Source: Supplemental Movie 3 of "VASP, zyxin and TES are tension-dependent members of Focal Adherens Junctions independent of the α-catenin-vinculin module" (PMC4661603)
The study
The authors use cultured cells, mainly human umbilical vein endothelial cells (HUVECs), to ask where the actin regulators VASP, zyxin and TES are found and how their localization relates to mechanical tension on cell-cell junctions.

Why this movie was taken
It is one of three matching live recordings, one per protein; this one is TES. Living HUVECs carry lentivirally expressed α-catenin-mCherry, used as a constitutive marker of cell-cell junctions, and TES-eGFP. Thrombin, an endothelial permeability factor that activates RhoA and induces actomyosin contraction, is added at 00:00:00. Widefield fluorescence, 60x oil objective, 37 °C. Three panels show the same field: left α-catenin (grey), middle TES (grey), right the merge (α-catenin red, TES green). The printed clock, read as h:min:s, runs from -00:15:00 to 00:43:30; 118 frames, so about 30 s per frame. No scale bar is given. Images were processed for display (sharpening, contrast; background subtraction or blur where needed).

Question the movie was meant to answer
Does the distribution of TES relative to the α-catenin-marked junctions change after thrombin is added, and if so, when and where?

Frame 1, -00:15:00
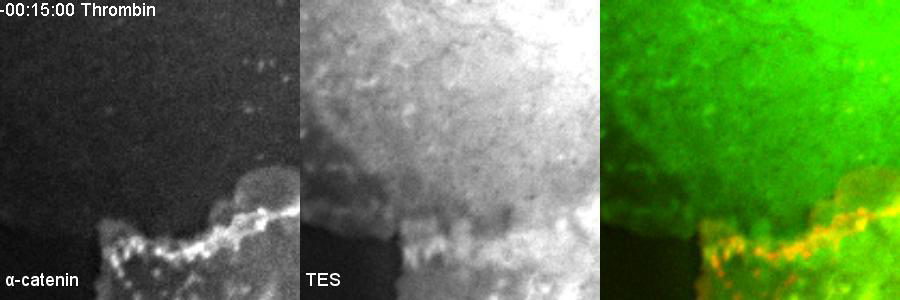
Two neighbouring endothelial cells share a cadherin-based junction here. VE-cadherin binds across the gap, and β-catenin and α-catenin connect it to actin. α-Catenin also senses force: under actomyosin pull it unfolds and recruits partners such as vinculin. TES is a LIM-domain protein known from other work at focal adhesions, stress fibres and also cell-cell contacts, where it may act with its partner zyxin (PMC4624954). Some TES at a junction is therefore expected, and the question is whether it changes. Thrombin will activate RhoA and raise contraction, testing whether TES moves to the junction when tension rises.

Before thrombin, the cells already hold a continuous but ragged contact, marked by a dense band of α-catenin. Near the cell-free gap, the band breaks into short, separate clusters, so this end is probably remodelling or already pulled by actin bundles. The lower cell, which has more α-catenin-mCherry, seems to push rounded lamellae past the junction, over or under its neighbour.

TES is mostly diffuse in the cytoplasm, brightest where the upper cell is probably thickest, which widefield imaging exaggerates. Small TES streaks away from the contact are probably focal adhesions. Some TES coincides with the α-catenin clusters near the gap, so the junction does not start free of TES; along the rest, cytoplasmic signal makes enrichment hard to judge.

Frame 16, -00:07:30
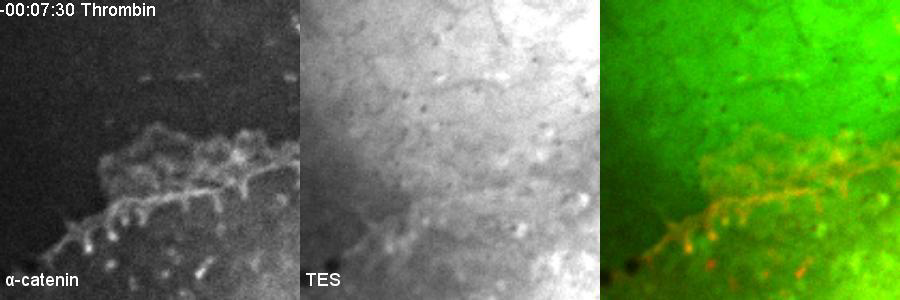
The two cells extend and rebuild their contact without thrombin. They close the gap beside the junction within about four minutes, and α-catenin then runs along the newly joined border as a thin line. The seal does not last: from about -00:09:00 to -00:08:30 a small round opening, dark for both proteins, forms again at that end and stays, so basal contacts here open and close on their own. The thick band becomes a narrow, nearly straight line with short fingers pointing into the lower cell. These fingers are probably cadherin contacts pulled by actin bundles, suggesting that basal contractility already loads the junction.

On the upper-cell side, the lamellae loop, merge and widen into a lacy α-catenin sheet. This resembles the junction-associated lamellipodia of other endothelial studies, where Arp2/3-driven overlap seeds new VE-cadherin adhesions (PMC7815704). Spreading over more contact area could explain the dimmer α-catenin line, though bleaching may contribute.

TES appears transiently in the looping lamella and as streaks at the newly joined end, then becomes fainter there. Most remains diffuse, with little clear enrichment along the straight line. TES may therefore join active remodelling sites briefly, but local thickness could mimic this.

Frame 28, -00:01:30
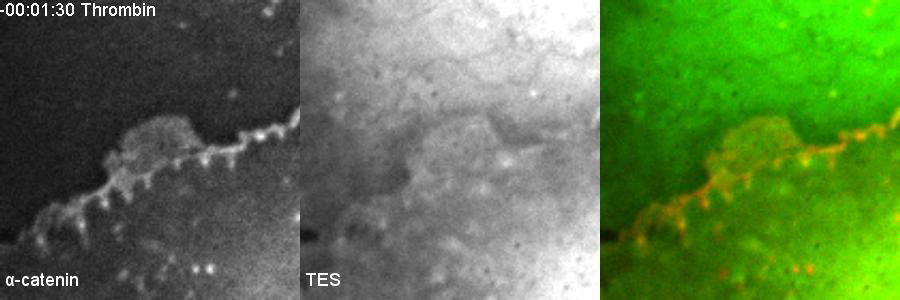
The lower cell is withdrawing much of its overlap with its neighbour, so the contact matures from a broad sheet into a narrow junction, still without thrombin. From about -00:05:30 to -00:03:30, the lacy α-catenin sheet collapses along the end farther from the gap, leaving a beaded line with short fingers into the lower cell. One lamella remains and rounds out again by -00:01:30, probably through renewed actin polymerization. Its even α-catenin and TES fill suggests lower-cell cytoplasm lying over or under the neighbour.

At the opposite end the contact loosens: a second round opening appears beside the first by -00:07:00, the two merge by -00:05:00, and the joint opening is largest around -00:04:00 before most of it closes by -00:02:30. These openings lack both proteins, so they are probably real gaps, formed and partly resealed under basal contractility alone.

As the overlap recedes, a TES-poor strip appears in the upper cell beside the junction, probably its thin margin. This supports thickness as the cause of much of the earlier lamellar TES signal. TES also forms a few small foci at α-catenin fingers, including a distinct one at -00:01:30, perhaps where actin bundles pull. These come and go, and most of the straight line shows no clear enrichment, giving a baseline of sparse, local junctional TES.

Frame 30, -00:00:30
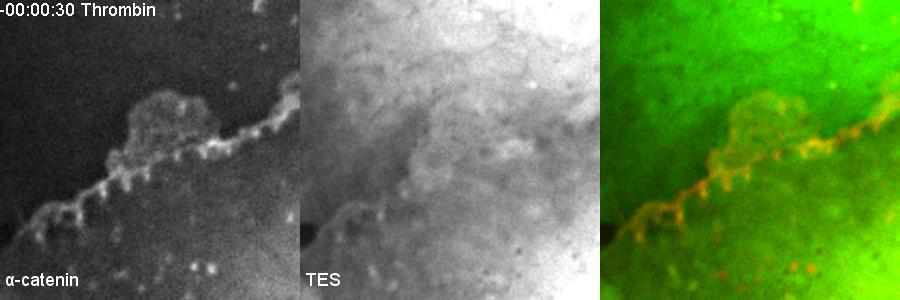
Still without thrombin, the lower cell keeps pushing membrane across its neighbour. Its remaining lamella extends farther over the upper cell, mostly by -00:01:00, and its margin is uneven by -00:00:30, perhaps as actin assembly becomes patchy. The α-catenin band also broadens at the end far from the gap, where a second overlap is starting. A small opening persists at the other end. At its margin a spike containing both proteins is briefly visible at -00:01:00, probably a filopodium or a retraction fibre, and is largely gone 30 s later.

The TES focus beside the lamella's base persists and widens into a patch, while α-catenin fills in between two neighbouring fingers there. TES may be joining a stressed or remodelling cadherin site, but a small fold or overlap could raise both signals. Most of the junction still lacks clear TES enrichment. The last baseline before thrombin is therefore an active contact with local TES patches and one small gap, so a thrombin response would need to be broader or longer-lasting than these.

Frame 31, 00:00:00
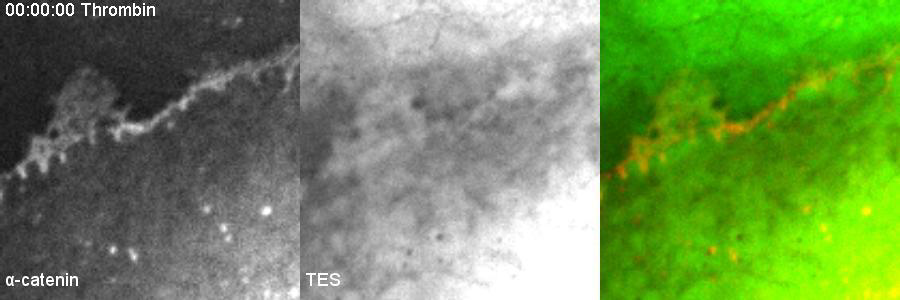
At the moment thrombin is added, the part of the junction still in view holds together, with no broad TES recruitment. The whole field, including the vesicle-like α-catenin spots, shifts together by more than a quarter of the view and TES looks hazier, so handling and refocusing, not contraction, probably account for the apparent displacement and brighter TES. The shift also takes the small opening present before thrombin out of view, so its fate can no longer be followed.

Allowing for that shift, the α-catenin fingers still point into the lower cell. The lamella persists but its margin is more frayed, with small indentations, continuing the unevenness seen before thrombin. Patchy actin assembly or slight retraction could explain this.

The TES patch beside the lamella's base is no longer distinct, although α-catenin stays dense there; TES may have left, or defocus may hide it. Another TES patch lies along the newly visible stretch farther from the gap, where α-catenin forms a loop, probably around overlapping membrane. Because that stretch was largely out of view, its patch cannot be called a thrombin response.

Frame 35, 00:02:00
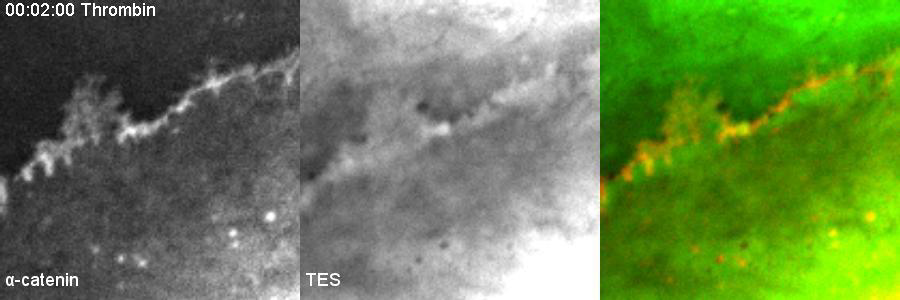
Within two minutes of thrombin, TES is concentrating at one site on the junction while the contact in view holds. At the dense α-catenin stretch beside the lamella's base, a TES focus is clear by 00:01:00; by 00:02:00 it has brightened further and lengthened along that stretch, standing about half again as far above its surroundings as the patch seen just before thrombin. That patch occupied about this spot, so part of the return may be recovered focus. Its continued brightening while nearby cytoplasm dims, however, favours real local accumulation, probably where actomyosin is starting to load cadherin complexes. RhoA-family activation within a minute or two of thrombin is known from other endothelial work (PMC4857094).

TES also follows the junction farther from the gap as a fuzzy, better-defined band, but cell thickness or overlap could contribute there.

The lamella loses its rounded margin and becomes narrow and spiky, probably as its membrane retracts between remaining attachments; thrombin also suppresses local lamellipodia in other endothelial cultures (PMC4320108). The lower cell's bright TES region also shrinks away from the contact, consistent with early contraction or a focus change. α-Catenin fingers persist, and no clear intercellular opening has formed in view.

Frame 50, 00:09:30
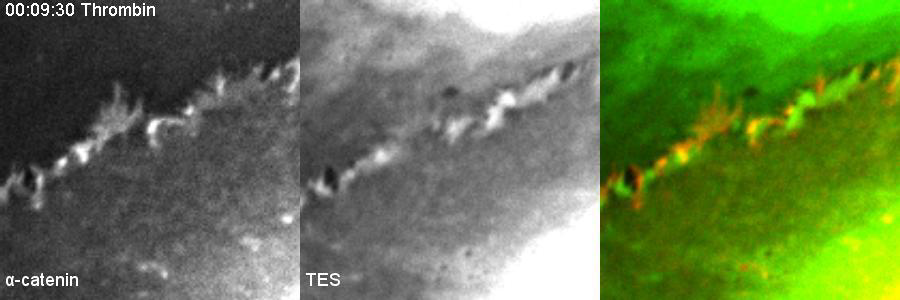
The two cells now pull hard enough to fragment their junction, and TES accumulates along much of it, beyond the sparse, short-lived baseline foci. TES first strengthens at the focus beside the lamella's base, then extends along the neighbouring stretch by 00:04:30 to 00:06:00. By 00:07:00 that stretch is the brighter one, while the original focus later breaks up. TES also brightens beyond the lamella's other side.

α-Catenin changes from a line into separated clusters, hooks and transverse bars, probably cadherin contacts reorganized by RhoA-driven actomyosin. Openings dark for both proteins enlarge at one end from about 00:04:30 and appear at the other by about 00:07:00, probably small intercellular gaps. The lamella shrinks to a spiky remnant.

TES partly overlaps α-catenin but also fills areas beside or between its clusters, so it may bind strained actin near cadherin rather than the complex itself. Membrane folding could contribute, but the sharp, sustained enrichment makes thickness alone unlikely.

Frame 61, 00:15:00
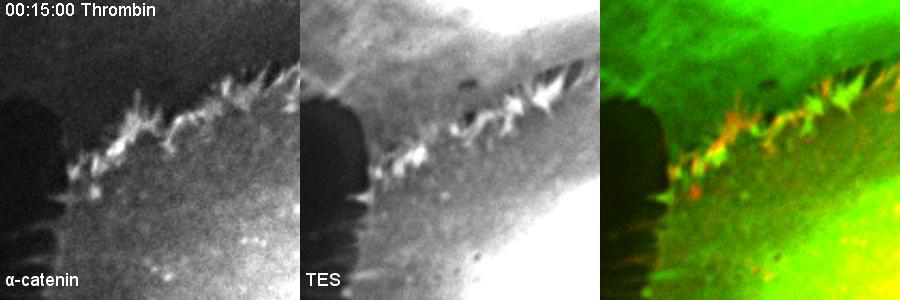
Contraction now pulls both cells back from a widening opening, while the part of the junction that holds keeps concentrating TES. The cell-free opening enters the view at one end of the contact around 00:11:30 and widens steadily. It comes from the side where a small opening existed before thrombin, so contraction may be enlarging an existing gap rather than tearing a new one. The upper cell's margin stays smooth and concave, suggesting a tensed actin cable, whereas the lower cell leaves thin, probably retraction, fibres. A TES-rich spike at its edge is probably an adhesion still gripping the substrate.

The nearby junction is pulled away from the opening more than the stretch beyond the lamella, so its clusters crowd together and the small hole there narrows and closes: local recoil rather than stage drift. One α-catenin clump separates from the line without TES, perhaps detached or internalized cadherin complexes.

TES sharpens into streaks and points at both ends, often on the lower-cell side of α-catenin. At the far end these lie between dark slits. This pattern favours TES at the ends of pulling actin bundles, and shows that α-catenin alone does not recruit it.

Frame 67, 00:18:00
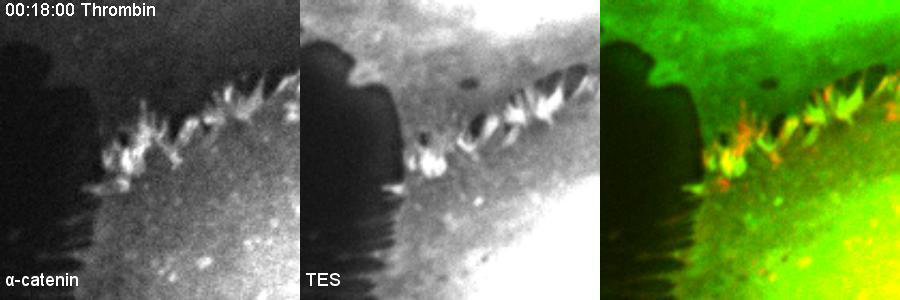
Contraction keeps shortening the surviving contact from its free end. The opening advances steadily along the junction, while the stretch beyond the lamella remnant barely moves. α-Catenin clusters near the opening are squeezed together, and the separate TES foci there merge into one bright, compact patch by about 00:17:00. Crowding adds to that brightness, so not all of it need be new recruitment. A small hole reopens just on the upper-cell side of this patch, so compression along the contact coexists with pulling across it.

The upper cell's edge now forms two concave arcs pinned at a TES-rich, α-catenin-poor cusp, probably a substrate adhesion resisting retraction. The lower cell leaves more retraction fibres. Its TES spike travels with the withdrawing edge, so it is not the fixed anchor suggested earlier; it may be a sliding adhesion.

At the far end, slits widen between persistent TES-rich bars, suggesting that these remaining attachments carry the load across the partly opened contact.

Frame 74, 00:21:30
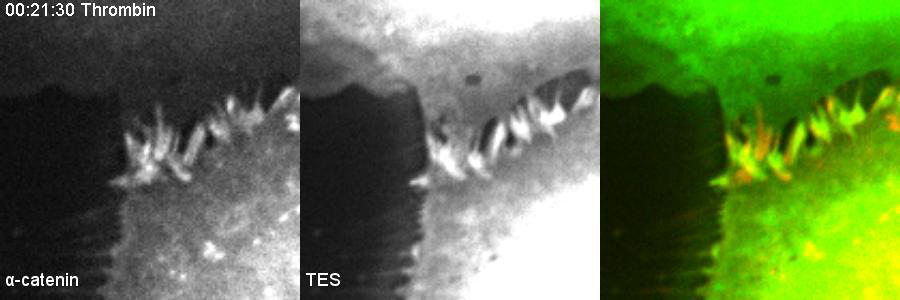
The upper cell's side of the opening starts to spread again while the surviving contact is still under load. From about 00:19:30 a thin, TES-poor sheet with an uneven, scalloped margin pushes into the opening, engulfing the TES-rich cusp and replacing one concave arc. This is probably an actin-driven lamellipodium, so local protrusion and contraction now coexist. The sheet could also belong to a third cell entering under or over the upper one.

The opening's edge along the contact keeps advancing, carrying the TES spike with it, and retraction fibres thin out. The compact TES patch is drawn out into an oblique streak. It runs at roughly 60° to the steep bars farther along and points back toward the upper cell's edge, so this end of the contact is probably being pulled in a different direction from the rest. The hole beside it narrows slightly until about 00:20:30, then starts to widen, consistent with renewed pulling there.

Farther along, the slits lengthen and join into an arched gap on the upper-cell side, spanned by TES-rich bars. One dense α-catenin clump stays TES-poor, so TES still marks only some of the crowded cadherin sites.

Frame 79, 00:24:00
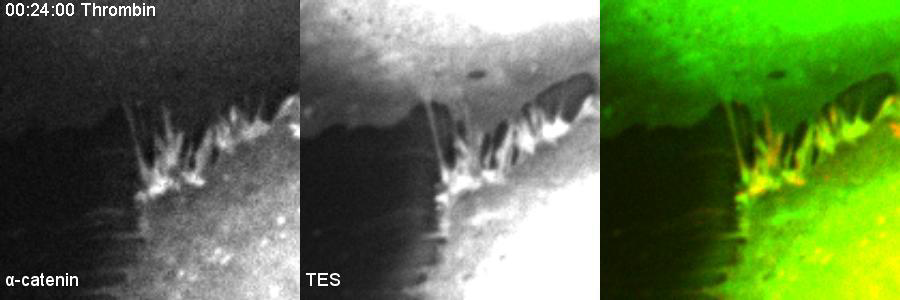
The contact nearest the opening is giving way by thinning into tethers, while its TES-rich clusters stay anchored on the lower cell. The small hole just inside the upper cell's edge, already widening, reaches along that edge and has about doubled in a minute by 00:22:00. It leaves the edge as a narrow strand by 00:23:00, which lengthens as the clusters move away with the lower cell. α-Catenin and TES both run along the strand, probably a membrane tether with an actin core still held by cadherin. The arched gap also enlarges between persistent TES-rich bars.

At the cluster's base, the α-catenin clump that lacked TES overlaps with it by 00:24:00. This could be late recruitment or simply compaction, whereas one α-catenin finger toward the upper cell remains TES-poor.

The upper cell's sheet keeps advancing into the opening, so local spreading continues beside failing adhesion. The lower cell's edge withdraws further, leaving TES-containing spikes, and a TES streak sharpens inside it, perhaps a stress fibre or focal adhesion.

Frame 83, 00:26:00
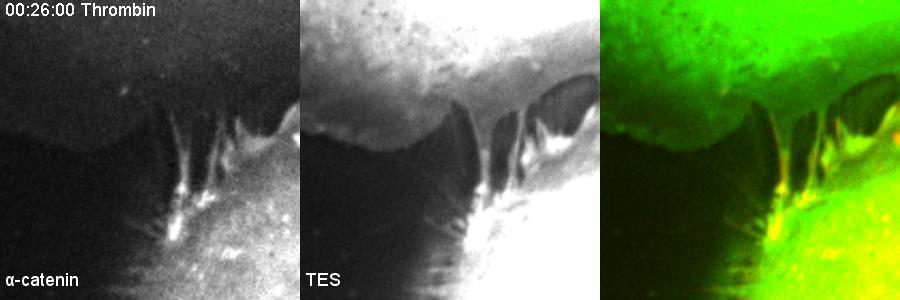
The tether nearest the opening fails, and the load falls on fewer attachments. Within 30 s of 00:24:00 the strand is gone. The TES- and α-catenin-rich cluster jumps deeper toward the lower cell and swings from lying along its edge to an oblique rod in line with the next attachment. This abrupt recoil shows that the strand was under tension. A small spot of α-catenin, initially with TES, stays on the upper cell, so the break probably left some adhesion material behind. TES there fades by 00:26:00 while the α-catenin spot persists, consistent with TES needing load, though the thickening sheet around it may mask TES.

The bar between two slits disappears by about 00:25:30, leaving two long tethers around one larger gap. Both carry α-catenin and TES, with brighter nodes toward the lower cell, and the upper cell is drawn into a funnel at one of them.

The upper cell's sheet meanwhile fills the notch left by the lost strand. The lower cell's TES brightens toward its edge, probably because the cell is thickening as it contracts, so enrichment at the cluster's base is now harder to judge.

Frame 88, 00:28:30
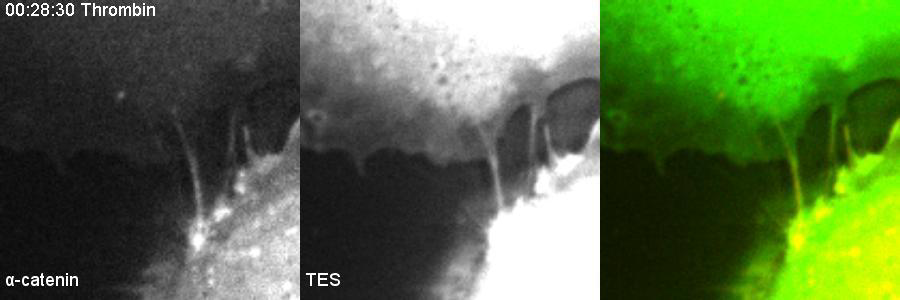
The contact now hangs on fewer, thinner links while the upper cell spreads back toward it. The second tether thins toward the lower cell and loses much of its TES contrast, but both proteins still trace it at 00:28:30, so it has stretched without breaking. A spike on the lower cell, rich in both proteins, leans toward it. The first tether stays taut and carries both α-catenin and TES, so it probably bears much of the remaining load. The oblique cluster at that tether's base compacts against the lower cell as its spikes fade, consistent with continued contraction. TES there merges into the brightness of the thickened cell body, so only the tethers and outlying clusters still report TES enrichment clearly.

The upper cell's sheet fills much of the opening beside the first tether, so the tether's upper α-catenin line now crosses the sheet. The membrane may be advancing along the tether, which could guide resealing, or simply passing under it. The sheet's scalloped edge and brief TES-bright fold suggest ruffling. The α-catenin spot left by the broken strand persists without distinct TES, still consistent with TES needing load.

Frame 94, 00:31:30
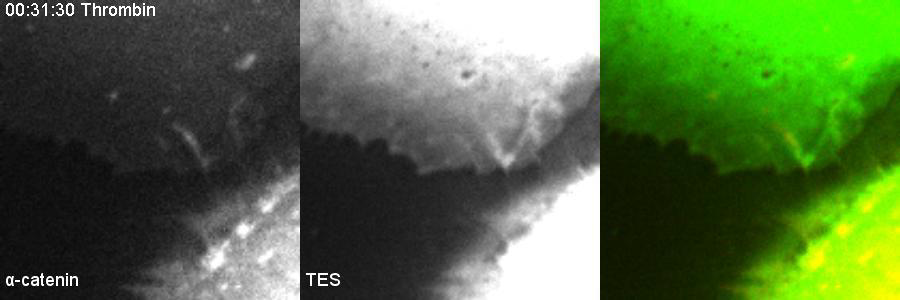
The last visible links between the two cells give way, and both free edges now spread instead of only being pulled apart. By 00:29:00 the second tether and the neighbouring spike join into a fork, which holds until 00:30:00. By 00:30:30 the fork is gone, and an α-catenin/TES remnant lies on the upper cell, so the arched gap joins the main opening. The first tether, probably carrying more load, thins by 00:31:00 and no longer spans the gap by 00:31:30.

The upper cell's sheet advances around both remnants. The lower cell puts out a hazy, thin margin, probably a lamella, beyond its row of α-catenin clusters. Whether TES has left those clusters cannot be judged, because the thick lower cell's TES signal is at the top of the display range there. On the upper cell, where TES can be read, it persists at the first tether's tip and along a V between the remnants. That does not fit a simple rule of TES only under load; recent rupture, a membrane fold or new substrate adhesion could explain it.

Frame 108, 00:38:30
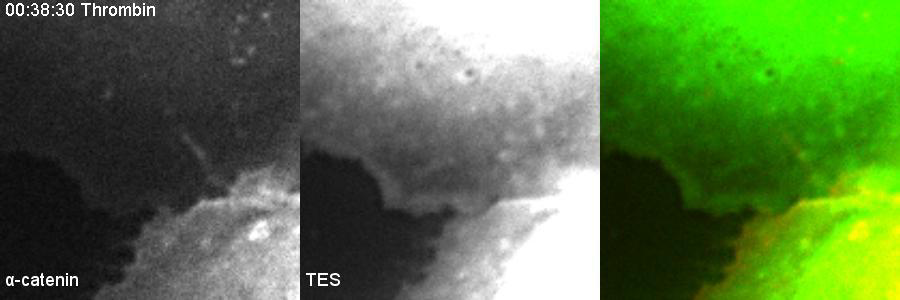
The two cells now reseal: both spread into the opening and rebuild a contact starting at the end farthest from it. The upper cell's sheet ruffles at 00:32:30, with TES-bright edge folds, and the lower cell's lamella advances past its old clusters. Their margins meet at the far end by about 00:34:00 to 00:35:00, and the contact zips toward the remaining opening. This fits RhoA activity waning and Rac/Arp2/3-driven protrusion taking over, as reported in other endothelial recovery work.

A new α-catenin line is clear by 00:37:30 and sharper at 00:38:30, with the lower cell's membrane apparently extending beyond part of it. Cadherin is probably re-engaging where the lamellae overlap. TES brightens there too, but overlap and the nearby thick cytoplasm could explain that.

The TES V disperses by 00:32:30. The upper cell's tether remnant loses distinct TES sooner than α-catenin, supporting load-dependent TES retention, although a TES spot lingers at its tip. Transient TES puncta behind the upper cell's new, thin margin may be young substrate adhesions or ruffles.

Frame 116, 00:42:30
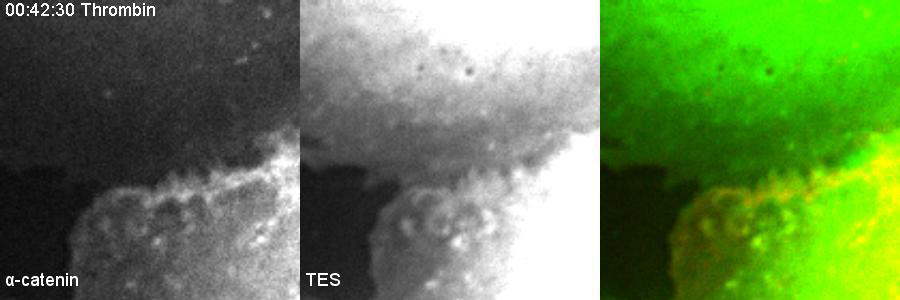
The cells keep zipping their contact closed toward the remaining opening, now with a continuous cadherin junction. By 00:40:00 α-catenin extends as a strong line almost to the opening's edge, then loops and partly doubles by 00:41:00, probably where lamellae fold and overlap. By 00:42:30 it is a scalloped band with short projections toward the upper cell. The lower cell's spiky free edge rounds into a smooth lamella, fitting continued recovery of protrusion over contraction.

TES follows the new line closely from 00:40:00 to 00:41:00, loops included, then becomes less distinct while α-catenin remains. This resembles the brief TES enrichment at remodelling contacts before thrombin, although folding could brighten both proteins. TES spots and rings then appear behind the junction in the lower cell, perhaps ruffles, macropinosomes or young adhesions.

The upper cell's tether remnant shortens toward the new junction and is gone by 00:42:00, probably incorporated or disassembled. The lower cell's old α-catenin clump opens into a ring and breaks up, suggesting turnover of former attachments.

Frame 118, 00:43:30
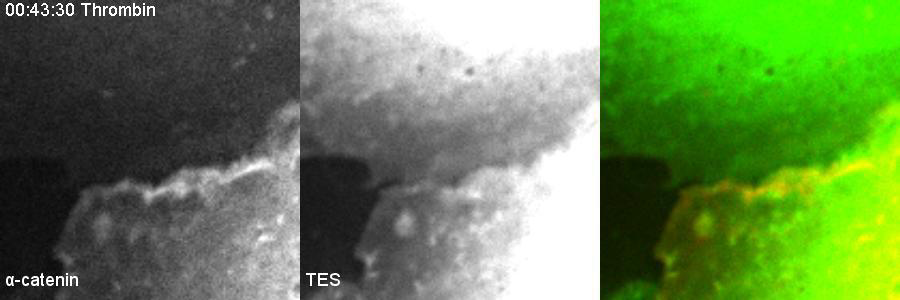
The two cells are consolidating their new contact, though a small opening remains beside it. The scalloped α-catenin band loses most of its short projections toward the upper cell and becomes smoother, with one sharp, bright segment, probably as cadherin clusters merge and the overlap narrows. At the far end, a hazy α-catenin-containing lamella keeps extending from the lower cell over or under its neighbour, so remodelling continues.

TES traces the new line only faintly, and thick cytoplasm hides the far end. Behind the line, TES rings collapse into short streaks by 00:43:00, then fade. Such rapid turnover favours ruffles or macropinosomes over stable adhesions. One round spot persists in both proteins, perhaps a vesicle or local thickening. The lower cell's smooth free edge becomes angular, ending in a point containing both proteins.

Across the movie, junctional TES was strongest and longest-lasting while contraction loaded the contact and weaker after resealing, consistent with tension-dependent recruitment, although tension itself was not measured.

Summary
Cadherins hold two endothelial cells together, and α-catenin links them to actin, so RhoA-driven contraction pulls on the contact. Before thrombin (-00:15:00 to 00:00:00) the cells keep remodelling their junction with overlapping lamellae. Small gaps at one end close, reopen and partly reseal, and TES is mostly diffuse with a few short-lived junctional foci. After thrombin the lamella retracts. By 00:09:30 α-catenin has broken into clusters and bars, with TES enriched along much of the contact. An opening enters view around 00:11:30, from the side where a gap already existed, and widens, while TES-rich bars bridge the slits at 00:18:00. One strand fails just after 00:24:00 with visible recoil; two long tethers still span the gap at 00:28:30 and part by 00:31:30. The upper cell had begun spreading again around 00:19:30, and the lower cell's margin joins in by about 00:31:30. The cells meet from about 00:34:00 and zip closed, probably as protrusion overtakes contraction. By 00:43:30 a continuous α-catenin junction is back, though a small opening remains and TES at the line is faint.

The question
Yes: TES shifts from sparse, brief foci to strong, sustained enrichment at the junction after thrombin. It begins at one site at 00:01:00 to 00:02:00, spreads by 00:04:30 to 00:09:30, and from about 00:15:00 to 00:22:30 holds a plateau with roughly three times the local contrast seen before thrombin, at the bars and clusters still joining the cells. It continues on tethers to about 00:31:00. After resealing it follows the new line briefly, at about half the plateau contrast (00:39:30 to 00:41:00), then returns to near its starting level.

The movie answers when and where clearly for this contact. It answers why only partly: tension was not measured, no untreated control is shown, the field and focus shifted at thrombin addition, and thickness, crowding and saturated TES in the lower cell obscure later frames. A companion recording supports a role for actomyosin: with the Rho-kinase inhibitor Y-27632, distinct junctional TES is largely lost within about eight minutes while α-catenin still marks the junction.

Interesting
1. TES and α-catenin only partly coincide at first: TES lies beside clusters, and some dense α-catenin stays TES-poor (00:09:30 to 00:21:30). Their overlap rises as the contact is drawn into tethers (correlation about 0.5 at 00:09:30, about 0.8 by 00:24:00), though crowding may contribute. TES may bind strained actin rather than the cadherin complex. Moderately sure. Test with super-resolution imaging of F-actin, vinculin and TES, and with α-catenin mutants that cannot bind actin or vinculin.

2. After strands break, TES on the upper cell tends to fade before α-catenin (00:24:00 to 00:26:00, and after 00:31:30), suggesting that load retains TES. Tentative, because there are few events, the spreading sheet may mask TES, and TES lingered at one tip. Test by laser-cutting single tethers, measuring loss of both proteins against a cytosolic marker.

3. The upper cell's side starts spreading around 00:19:30 while the neighbouring contact is still under load, so contraction and protrusion may be controlled locally. Fairly sure of the timing, less of the cause; a third cell could contribute. In other HUVEC work Rac1 activity recovers only 30 to 60 min after thrombin (PMC4254100), so this spreading looks early. Test with RhoA and Rac biosensors, single-cell labels, and local Rac or Arp2/3 inhibition.

